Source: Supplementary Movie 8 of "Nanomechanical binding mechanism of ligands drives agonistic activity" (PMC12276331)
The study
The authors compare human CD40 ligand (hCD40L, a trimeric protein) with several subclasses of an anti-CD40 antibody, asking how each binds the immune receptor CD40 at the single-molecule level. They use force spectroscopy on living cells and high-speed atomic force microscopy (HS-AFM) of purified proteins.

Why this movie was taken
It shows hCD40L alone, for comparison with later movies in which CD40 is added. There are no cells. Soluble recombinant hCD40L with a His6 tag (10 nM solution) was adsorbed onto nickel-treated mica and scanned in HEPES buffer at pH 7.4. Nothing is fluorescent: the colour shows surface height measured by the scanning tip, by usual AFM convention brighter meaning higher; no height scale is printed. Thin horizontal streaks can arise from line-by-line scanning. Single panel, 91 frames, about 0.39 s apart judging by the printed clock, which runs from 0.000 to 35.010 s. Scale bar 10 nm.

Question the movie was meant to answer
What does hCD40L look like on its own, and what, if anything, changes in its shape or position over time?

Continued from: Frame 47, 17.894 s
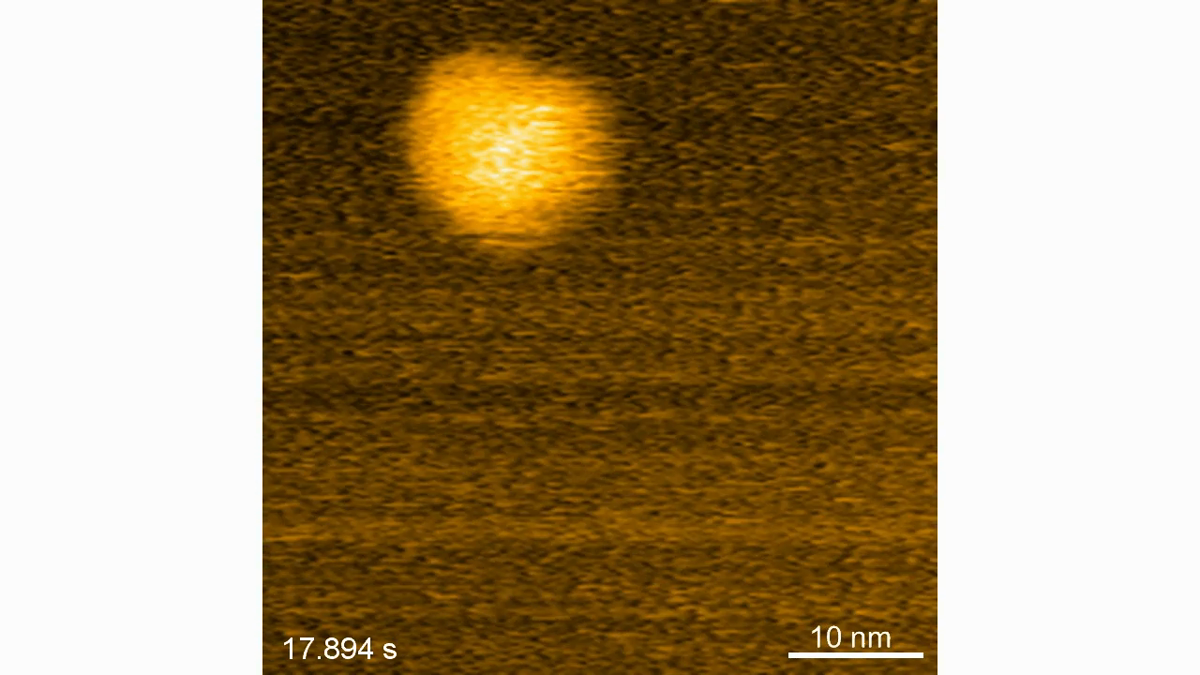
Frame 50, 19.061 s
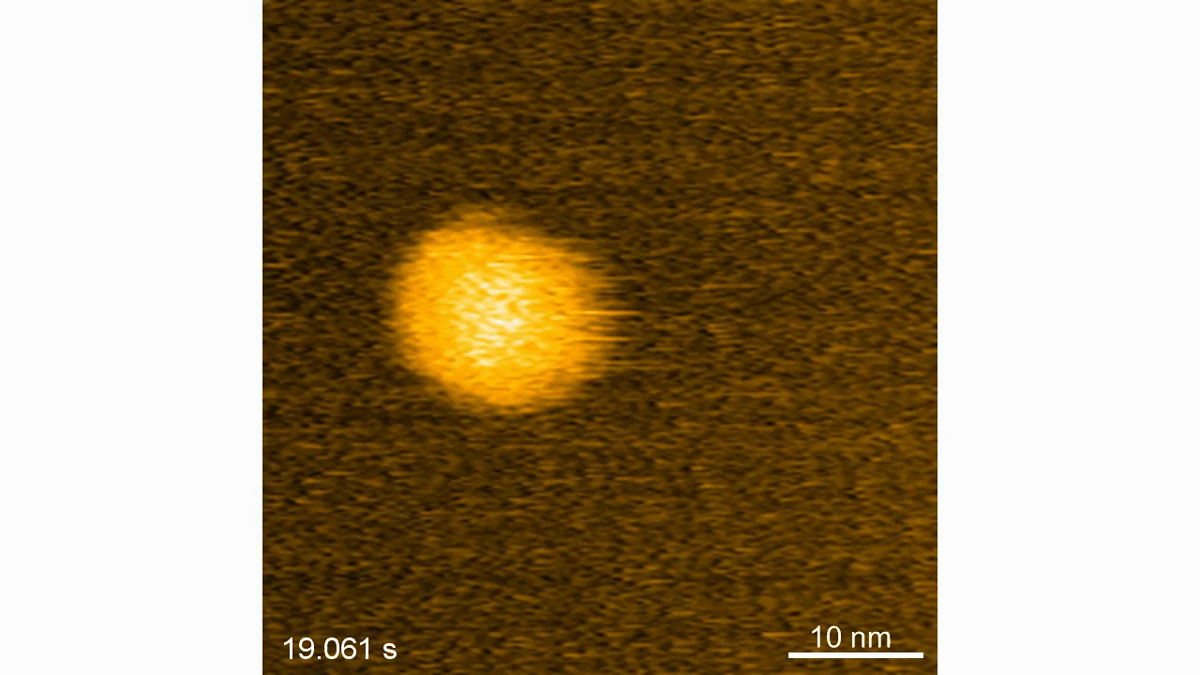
HCD40L stays a compact single dome over these 1.2 s, so the trimer probably remains assembled, though its subunits are still unresolved. It moves about 12 nm along the slow scan axis, with under 1 nm sideways: barely at first, then about 7 nm by 18.672 s and 4 nm more by 19.061 s. Such one-axis travel fits stage or scan drift better than free sliding, although directed pushing by the tip remains possible.

Its brief shortening to about 13 nm along that axis, with recovery to about 15 nm, coincides with the largest step. At that speed the ligand would shift about 2 nm while the tip crosses it, enough to explain the change without flexing.

The streaks stay on the same flank along the fast lines, favouring tip-tracking lag, though a mobile tag could contribute. With the ligand now mid-field, a partner 27-42 nm away would lie mostly out of view, so its absence here says little.

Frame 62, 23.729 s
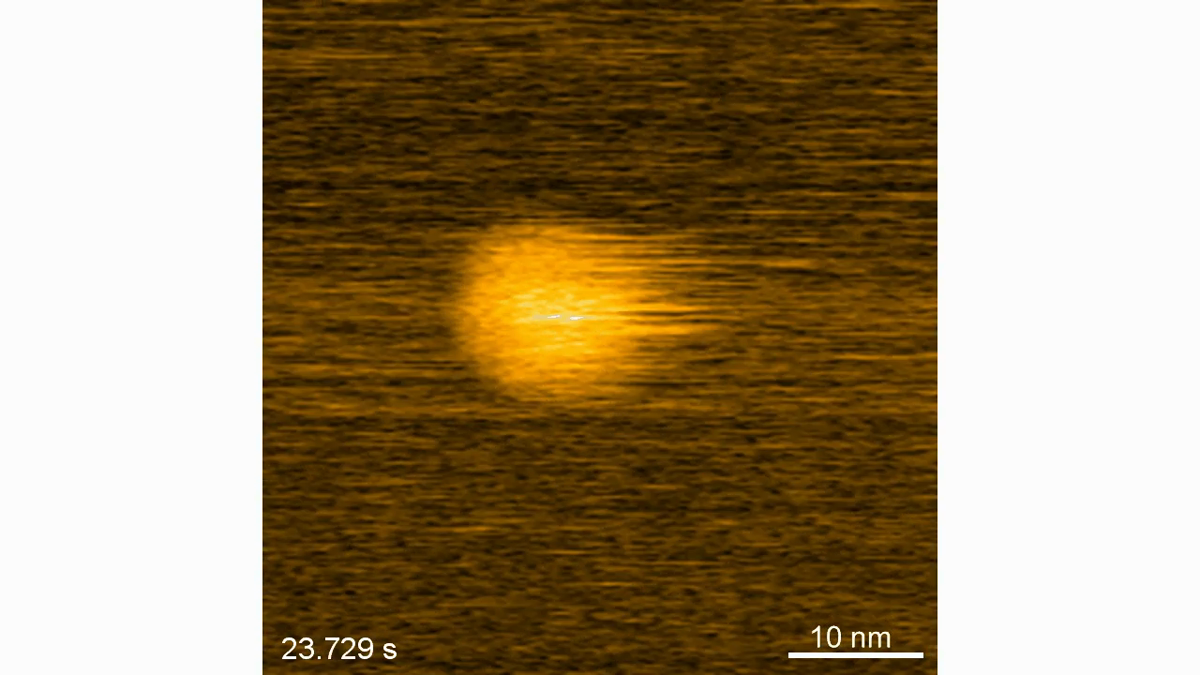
HCD40L ends this 4.7 s still a compact single dome, so the trimer probably remains assembled. Its slow-axis extent fluctuates between about 13 and 16 nm without a trend, so there is no sustained opening or flexing. Its slow-axis position moves back and forth by several nanometres and ends near where it began. Sideways it makes one lasting shift of about 4-5 nm between 21.006 and 21.395 s, then stays within about 1 nm. With no second dome in view after that shift, a short slide to a new resting spot and a stage offset look the same.

At 20.617 s, as the ligand moves away, the cap of another dome enters opposite it, roughly 34 nm off, within the old spacing, and is still just visible at 21.006 s. It sits on the same side as the partner seen earlier, about 2-3 nm to one side of the ligand's line. That fits the partner having stayed on the mica out of view, and gives no support to unbinding.

By 23.729 s streaks trail the ragged flank by at least 5 nm. Mica away from the protein streaks too, so poorer tip tracking is likelier than a chain unfolding, though a mobile tag could contribute.

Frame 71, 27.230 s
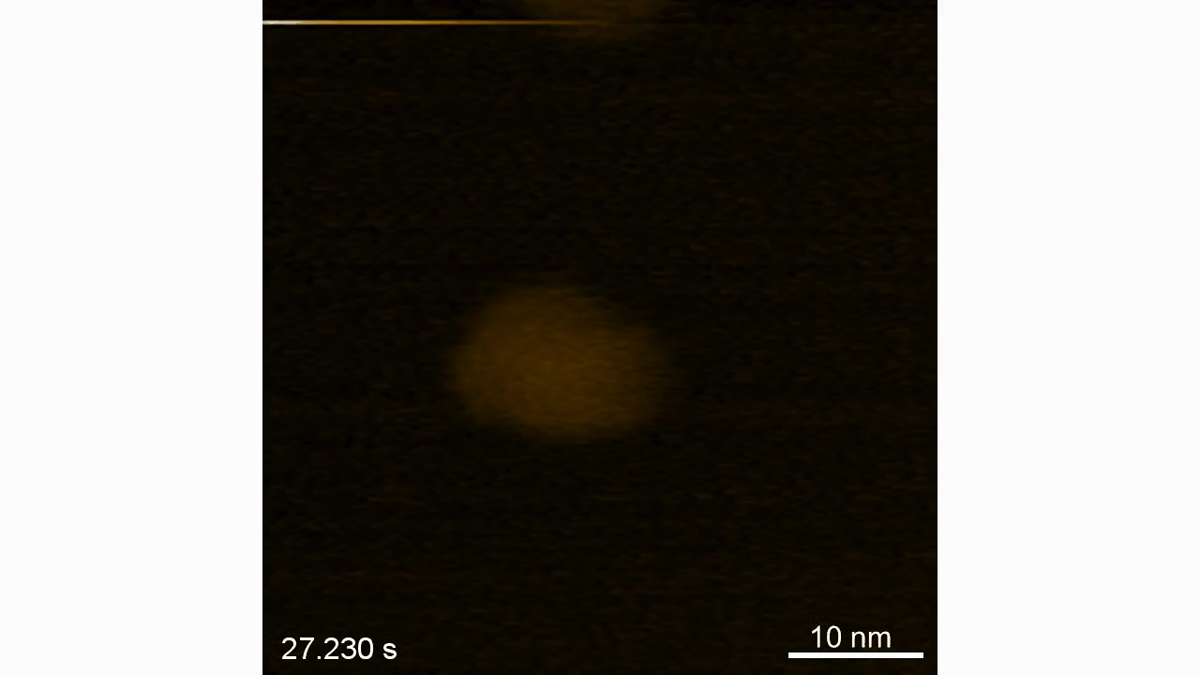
HCD40L stays a compact single dome over these 3.5 s, within about 1-1.5 nm sideways, so the trimer probably remains assembled and held in place. The long streaks are strong through 24.507 s, then largely clear from mica and protein together by 24.896 s. That strengthens the tip-tracking explanation over an unfolding chain, although a short ragged flank remains.

Along the slow axis the dome's extent swings from about 13 to 18 nm and back, ending near 12 nm, while its width along the fast lines stays mostly at 15-17 nm. The neighbour's edge shows at 24.507 s, again at 25.674 s, when the ligand is shortened, is gone at 26.063 s as it lengthens, and returns more fully at 27.230 s. Gap and protein therefore seem to compress together, roughly 30 nm apart if the hidden dome is similar in size, favouring scan distortion over flexing or repeated unbinding.

The neighbour's cap lies about 2-3 nm to one side of the ligand's line, as it did before the sideways jump at 21.395 s. Both particles therefore shared that jump, which makes a stage or scan offset likelier than a slide by one ligand. The final dimming again accompanies a single-line spike, so it does not show lost height.

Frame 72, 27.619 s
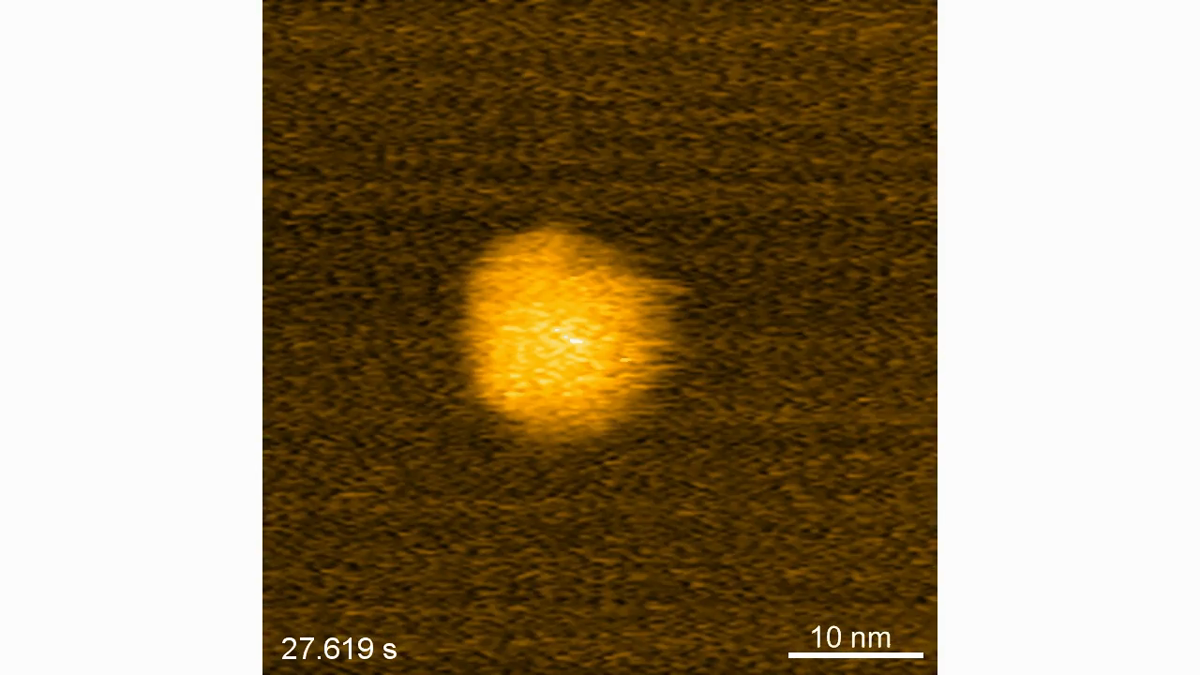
HCD40L remains one compact dome through this 0.39 s step, giving no sign that the trimer opens or dissociates. Its extent along the slow scan axis recovers from about 12 to 16 nm, while its width along the fast lines stays near 15-16 nm. Dimming alone would have shrunk both directions, so the earlier short outline was not just a faint rim lost from view. As the same one-axis swing has reversed repeatedly, scan distortion remains likelier than a flexing protein.

The far edge holds its place while the edge facing the neighbouring dome moves about 4 nm toward it. Even with the gap unchanged at about 18 nm, that would carry the neighbour just out of view, so its disappearance is not evidence of unbinding. Mica and protein regain contrast together once the spike is gone, supporting a reset height scale. The outline is again faintly angular, tapering to the streaked flank, but no subunits are resolved.

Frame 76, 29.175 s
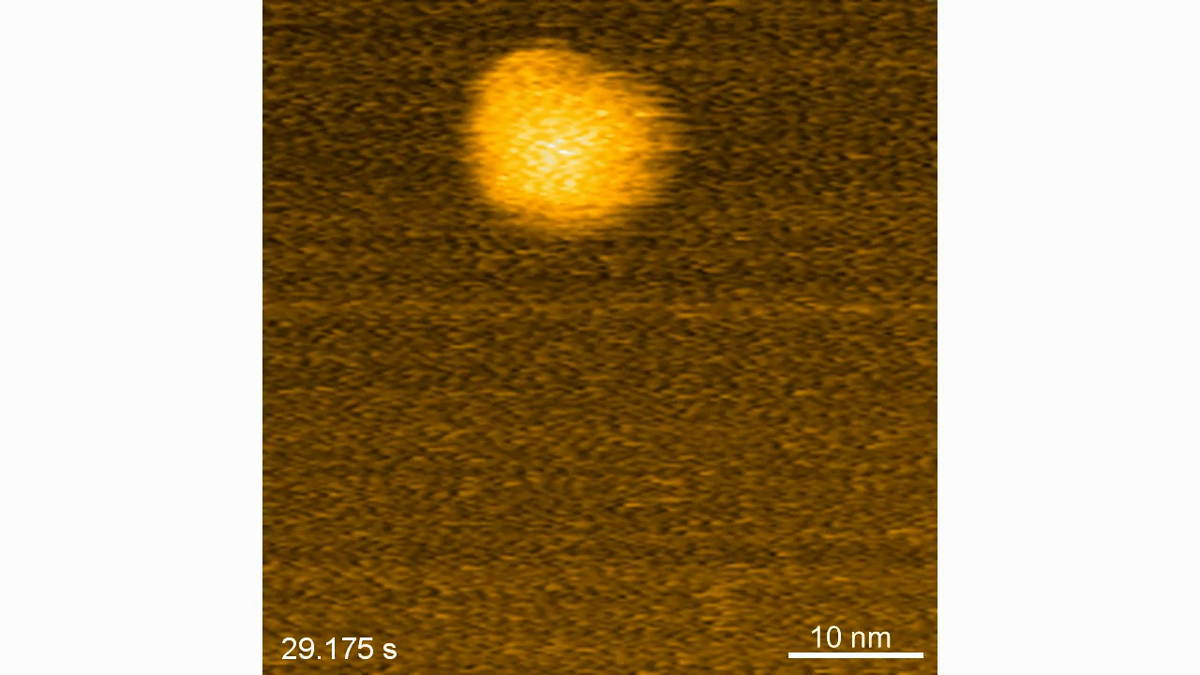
HCD40L keeps its compact single dome over these 1.6 s, so the trimer probably stays assembled, although its subunits remain unresolved. The molecule shortens to about 11 nm along the slow scan axis at 28.008 s, then recovers to about 17 nm within one frame while its width along the fast lines stays near 16 nm. Its centre moves only about 2 nm in that first step, so steady drift is too slow to explain the shortening; an uneven scan within the frame is likelier than a flexing protein.

The ligand travels about 14 nm along that axis, roughly half of it in the last step, with almost no sideways shift. This again fits stage or scan drift better than free sliding.

All of that travel is toward the side on which the neighbour has appeared, which carries the neighbour farther out of view. Even at 28.008 s the space left on that side, about 18 nm, is slightly less than the recent gap. The roughly 33 nm of bare mica on the open side is therefore expected, and the neighbour's absence says nothing about unbinding.

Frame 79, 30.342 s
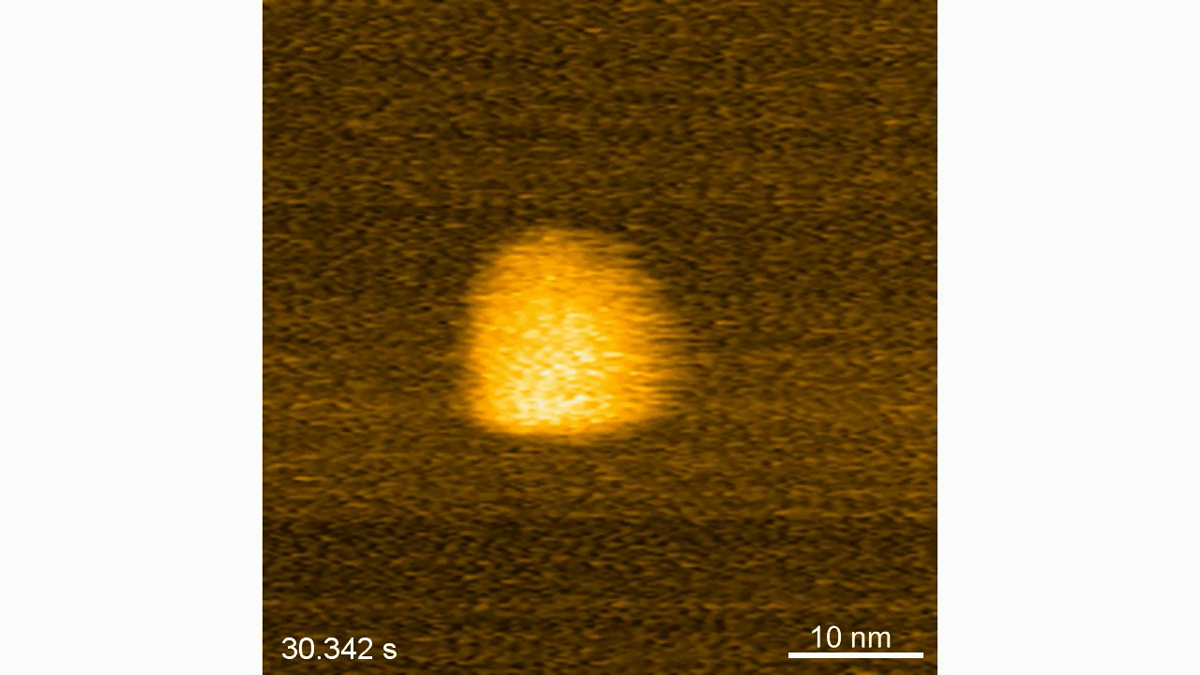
HCD40L remains one compact dome over these 1.2 s, with no lobe or fragment leaving it, so the trimer probably stays assembled. It shifts about 14-15 nm along the slow scan axis in accelerating steps of roughly 2, 5 and 8 nm, yet under 1 nm sideways. That again favours stage or scan drift over free sliding on mica, although directed pushing by the tip remains possible.

The dome narrows to a faintly triangular form about 13 nm long at 29.953 s, then lengthens to about 16 nm with a flat edge along a scan line and its highest region crowded against that edge. A trimer rocking on its tags could move its high point this way. Uneven scanning during the fastest shift is likelier, since width along the fast lines stays near 15-16 nm and the flat edge follows the scan direction; one frame cannot decide.

Bare mica now extends about 17 nm on both sides, close to the earlier 18 nm gap, so a missing neighbour here says little.

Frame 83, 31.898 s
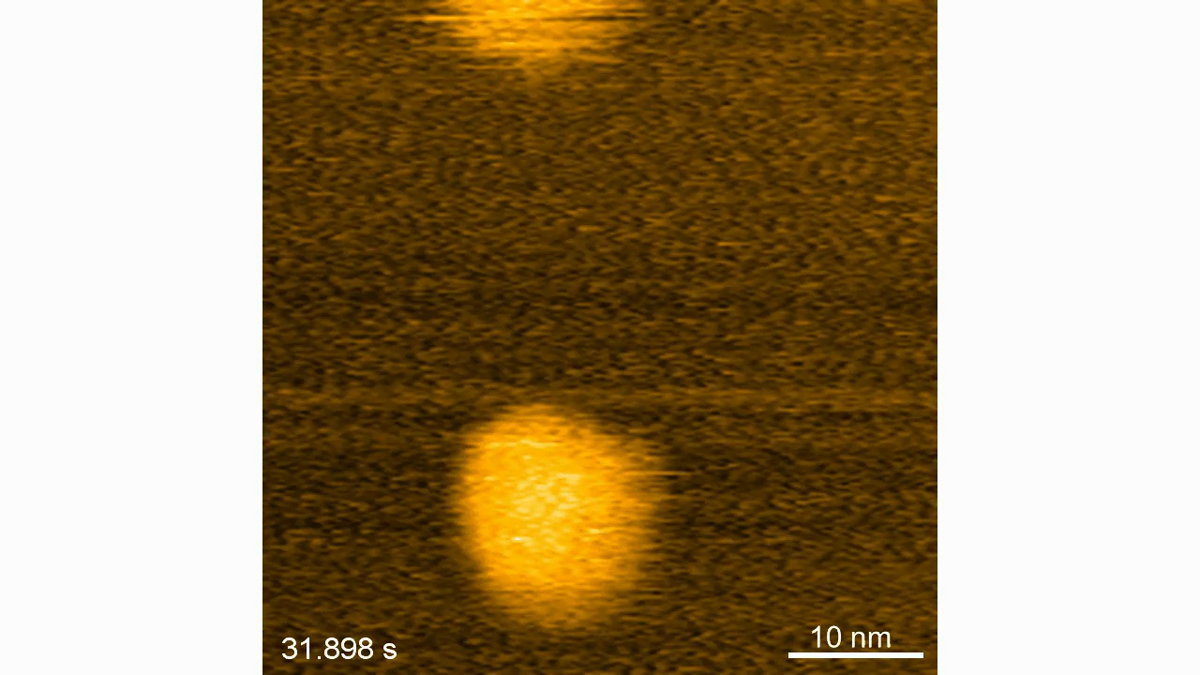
HCD40L's main particle stays one compact dome over these 1.6 s, so the trimer probably remains assembled. The flat edge and displaced high point are gone within one frame, leaving a rounded outline, which favours uneven scanning over a lasting tilt. The dome is about 11-12 nm long along the slow axis at 30.731 s, 13 nm by 31.509 s and 17 nm at 31.898 s, still 15-16 nm along the fast lines. In that last step the gap to its neighbour also widens, from about 19 to 24 nm, again as a stretched scan would produce.

The neighbour returns as the ligand moves about 7 nm away in the first step. At that spacing it would have lain just out of view before, so no new landing is needed. Where most of it shows, at 31.509 s, it is still only about two-thirds as high as the main ligand, as after the earlier disturbance.

The neighbour then starts to move by itself. It crosses from about 2 nm on one side of the ligand's line to about 1.5 nm on the other, while the main ligand shifts by under 1 nm. Stage drift would carry both, so a real slide of a loosely held particle is the likelier reading, perhaps pushed by the tip, since the neighbour's scan lines streak as it happens. The cap is cropped, so this is not yet certain.

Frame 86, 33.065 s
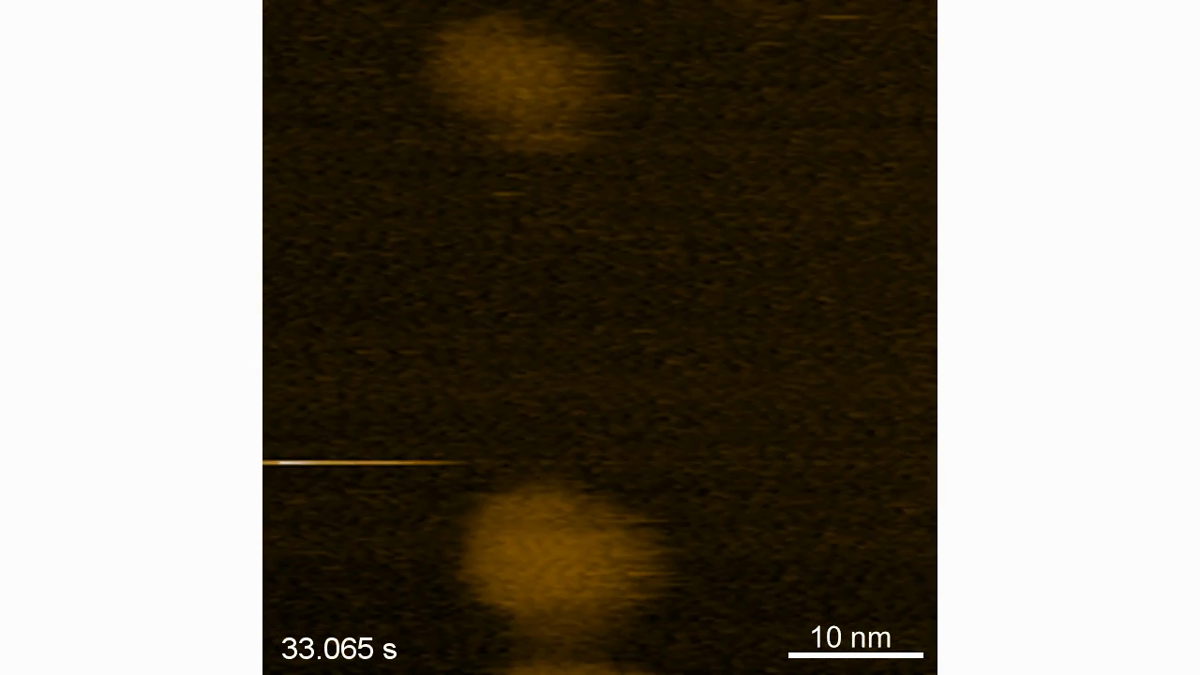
HCD40L's main particle keeps its compact single dome over these 1.2 s, so that trimer probably stays assembled. Its width along the fast lines holds near 15 nm, and its sideways position barely changes. The slow-axis extent again fluctuates, from about 16 to 11 nm, with no lobe separating.

The neighbour was indeed only hidden by the border: it comes fully into view, first as a sheared sliver about 6 nm long, then as a dome about 10-11 nm long. It shifts a further 3 nm or so sideways and partly returns while the main ligand stays put, and it is about a third lower in the same frames throughout, which a reset height scale cannot explain. Earlier, domes in this part of the scan reached full height, so the difference probably belongs to the particle. This favours a second particle that is both lower and more loosely held than the main trimer, although the sliver shows that its scan lines are also disturbed.

A third cap appears only about 2 nm beyond the main dome, aligned with it, as at 12.837 s. It could be a repeat image near the end of the scan or something touching down briefly; one frame cannot tell.

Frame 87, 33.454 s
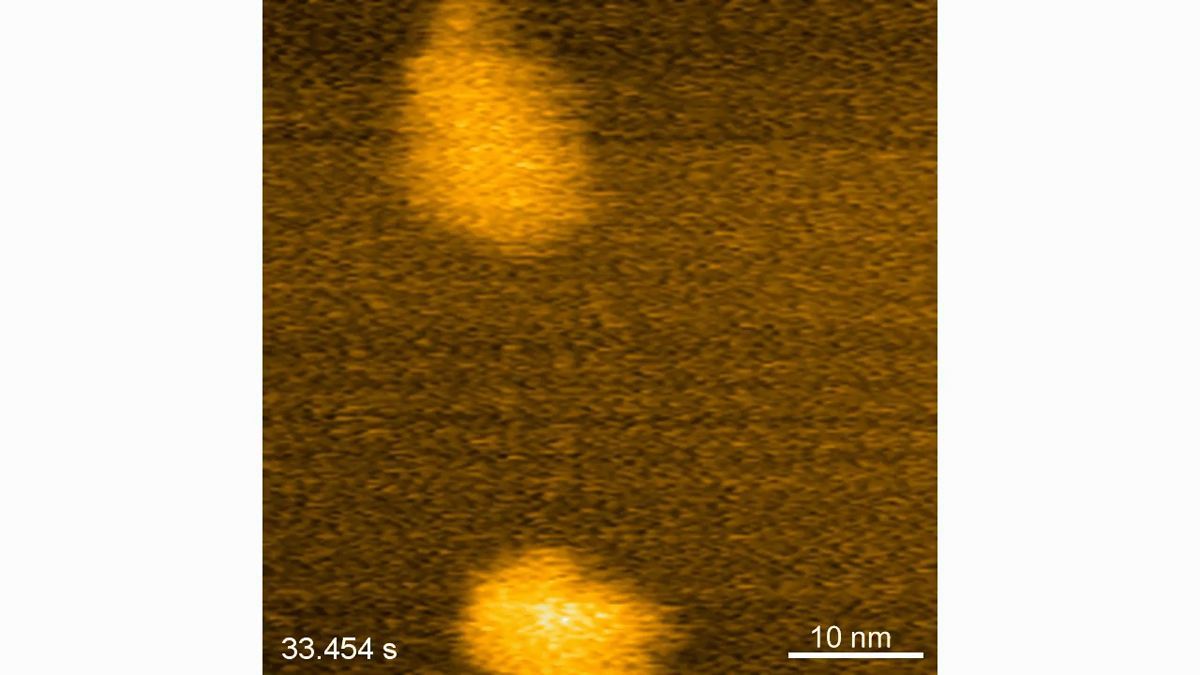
HCD40L stays in compact domes, with no lobe clearly separating, so the main trimer probably remains assembled. Both particles move about 5-7 nm the same way along the slow scan axis, again favouring stage or scan drift for that axis. The main ligand is now cropped by the border, which would also carry the third cap out of view.

The neighbour shifts about 2 nm farther sideways while the main ligand hardly moves, and it remains about 40% lower now that the spike is gone and contrast has recovered. This strengthens the case for a second particle, seated differently or altered, that is slipping on the mica independently, although distortion early in the scan may add to it.

The neighbour lengthens from about 10 to at least 16 nm, plus a narrow neck reaching the border, yet the gap to the main ligand shrinks by 2-3 nm. A uniform scan stretch cannot do both, so any distortion must be uneven. The neck could be a tag or linker, a brief rearrangement, or a sheared partial image; one frame cannot decide.

